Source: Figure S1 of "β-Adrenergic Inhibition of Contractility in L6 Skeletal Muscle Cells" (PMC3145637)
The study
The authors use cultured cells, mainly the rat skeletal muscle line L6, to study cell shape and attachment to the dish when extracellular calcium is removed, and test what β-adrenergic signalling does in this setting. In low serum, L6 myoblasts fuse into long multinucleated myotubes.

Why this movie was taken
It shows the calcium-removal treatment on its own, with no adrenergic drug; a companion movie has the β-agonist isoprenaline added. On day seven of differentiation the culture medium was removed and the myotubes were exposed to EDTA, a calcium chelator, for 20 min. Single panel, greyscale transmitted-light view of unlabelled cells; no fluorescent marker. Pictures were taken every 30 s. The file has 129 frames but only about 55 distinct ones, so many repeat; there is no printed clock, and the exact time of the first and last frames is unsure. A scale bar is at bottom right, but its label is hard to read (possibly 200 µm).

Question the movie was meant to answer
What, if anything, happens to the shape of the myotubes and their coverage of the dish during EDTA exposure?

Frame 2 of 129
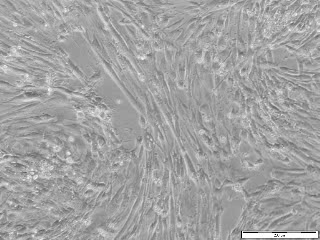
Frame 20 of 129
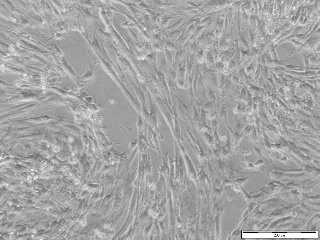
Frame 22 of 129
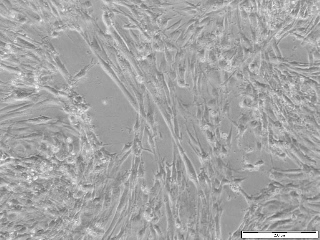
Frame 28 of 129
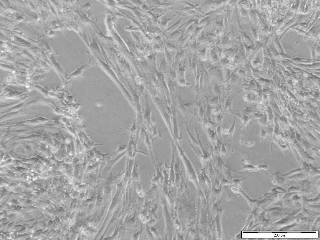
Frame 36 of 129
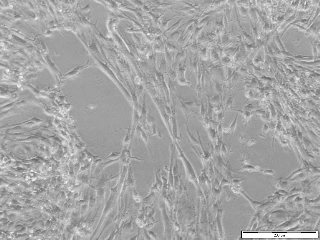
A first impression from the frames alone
Bodies on bare dish follow the sheet at a distance, suggesting an unseen film or threads. In the frames, the lower body keeps an almost constant distance from a bright edge cell while both move (66 to 109), then closes slightly. The upper one already lay in the original gap. It follows in the same direction but covers only about three-quarters of the edge's distance, lagging most around frames 51 to 66. The two bodies do not move at the same speed, so one uniform current fits poorly. Other specks in the gap stay still, though some of those could be dirt in the optics and so poor controls. Inference: a stretchable matrix film or thin membrane threads extend beyond the visible edge and are dragged along, so some failure may lie between matrix and plastic rather than between integrin and matrix. This would change what 'EDTA detachment' means here.

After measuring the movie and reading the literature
Loose specks trail a peeling muscle-cell sheet
In one movie of muscle cells deprived of calcium, the four small bodies that clearly moved on cleared dish all drifted the same way as a nearby retreating edge of the cell sheet; what connects them to it, if anything, was not seen.

The tests that would decide the mechanism, labelled matrix, a membrane dye and beads, cannot be run on this file, and a search for a tether at the two named bodies found none. What follows concerns motion in one field.

Removing calcium makes the L6 myotube sheet contract and retreat; by a texture measure, bare area rises from 0.2% to 36%. Both named bodies move the same way as the left-hand mass. The upper travels about 67 px and covers 0.65 of the edge's movement, lagging most at frames 57-79. The lower appears at the sheet edge at frames 65-72 and stays 13-14.5 px from one edge cell until frame 115, closing to 12.4 px. The scale bar is still and the specks measured shift by 1-3 px, so this is not stage drift.

Other bodies give a useful comparison. A third in the same gap moves downwards, as the lower tissue does, and one in the right gap moves right and down beside an edge doing the same. Thus 4 of 4 clearly moving bodies go with a nearby retreating edge, in different directions, which a uniform current cannot do. The other four right-gap bodies move at most 3 px, mostly beside tissue that moves 0-4 px.

Several results cut against a simple tether. The third body's closest tissue is at first a still fibre; it lies near the end of a thread running up to that fibre, and it falls behind the lower tip from 20 to 30 px. The upper body's following ratio varies. No line joins either named body to the edge, though a known thread shows as a dip of about 12 grey levels. Matching step sizes are uninformative, because distant tissue fluctuates alike.

I favour a fine cell process for the lower body; local fluid drawn by the lifting sheet is nearly as likely overall, and more so for the upper and third bodies. A continuous film is the weakest idea: nothing film-like is visible, and specks stay put as the upper body passes, although these may be optical dirt. The movie cannot locate failure at the matrix-plastic interface.

The isoprenaline movie has no bare gap. The source text read is silent; Fig. 2A shows the bodies and Fig. 2B only actin. The nearest precedent is slipping retraction fibres in Accutase-treated HeLa cells; sheets released with their matrix are known from another method. This is a new setting for a known kind of behaviour.

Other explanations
1. LOCAL FLOW drawn by the lifting sheet, carrying loose debris: about 35%. For: the upper and third bodies lag increasingly, no link is seen, and bodies beside still edges stay nearly still. Against (inference): one-to-one motion at 13-14 px is high for flow beside a wall. No beads or depth data.

2. UNIFORM CURRENT or stage drift: under 3%. Excluded by different directions and nearly still specks.

3. STRETCHABLE MATRIX FILM: about 10%. For: co-motion over tens of px. Against: no film or wrinkle is seen, and specks, including one at (83,110) that the upper body passed, stay within about 1 px where reliably matched. These specks may be optical dirt; the frame 1 stage jump did not settle it for speck A. Speck A's extra creep of about 1.6 px is too isolated to count as strain.

4. ACTIVE CRAWLING: about 3%.

CAUTION. Step sizes correlate between lower body and edge cell (r=0.87), but equally between upper body and that edge cell (0.875), and between edge cell and distant right-hand tissue (0.74). Uneven intervals can give this, so it is not evidence of coupling.

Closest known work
Nearest: PMC10165398 (opened). HeLa cells rounding in Accutase leave retraction fibres whose adhesions slip, so the tips move in from the original footprint; with EDTA, adhesion loss is slower and ROCK-dependent. Same: structures beyond the visible edge slip as contractile cells de-adhere. Differs: single cells, mainly Accutase, identified fibres, no separate bodies. Left as new: only that separate bodies co-move with a retreating myotube sheet in EDTA, 4 bodies in one movie, cause unknown.

PMC6883536 (opened): temperature-released cell sheets keep fibronectin and laminin, which makes matrix leaving with a sheet plausible; different release method, no trailing debris.

PMC11047953 (opened): skeletal muscle cultures peel and matrix proteases promote it; no interface or debris tracking.

PMC3145637 (source, opened): detachment only.

PMC9786993, PMC11473597 (not opened, listed): retraction fibres left behind moving cells.

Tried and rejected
My first wording, that bodies follow their nearest edge: narrowed, since the third body's closest tissue at first is a still fibre and it falls behind the lower tip. Step correlation as proof of coupling: rejected, since distant tissue correlates too. Co-moving averages to find a tether: nothing resolved, with a positive control on a visible thread. Using the stage jump to place speck A on dish or optics: inconclusive. Tracking the lower body before frame 65: unreliable inside the sheet. Edge row y=112 locked on to the upper body, so y=120 was used. Automatic speck detection gave few usable tracks. S2 has no gap to test.

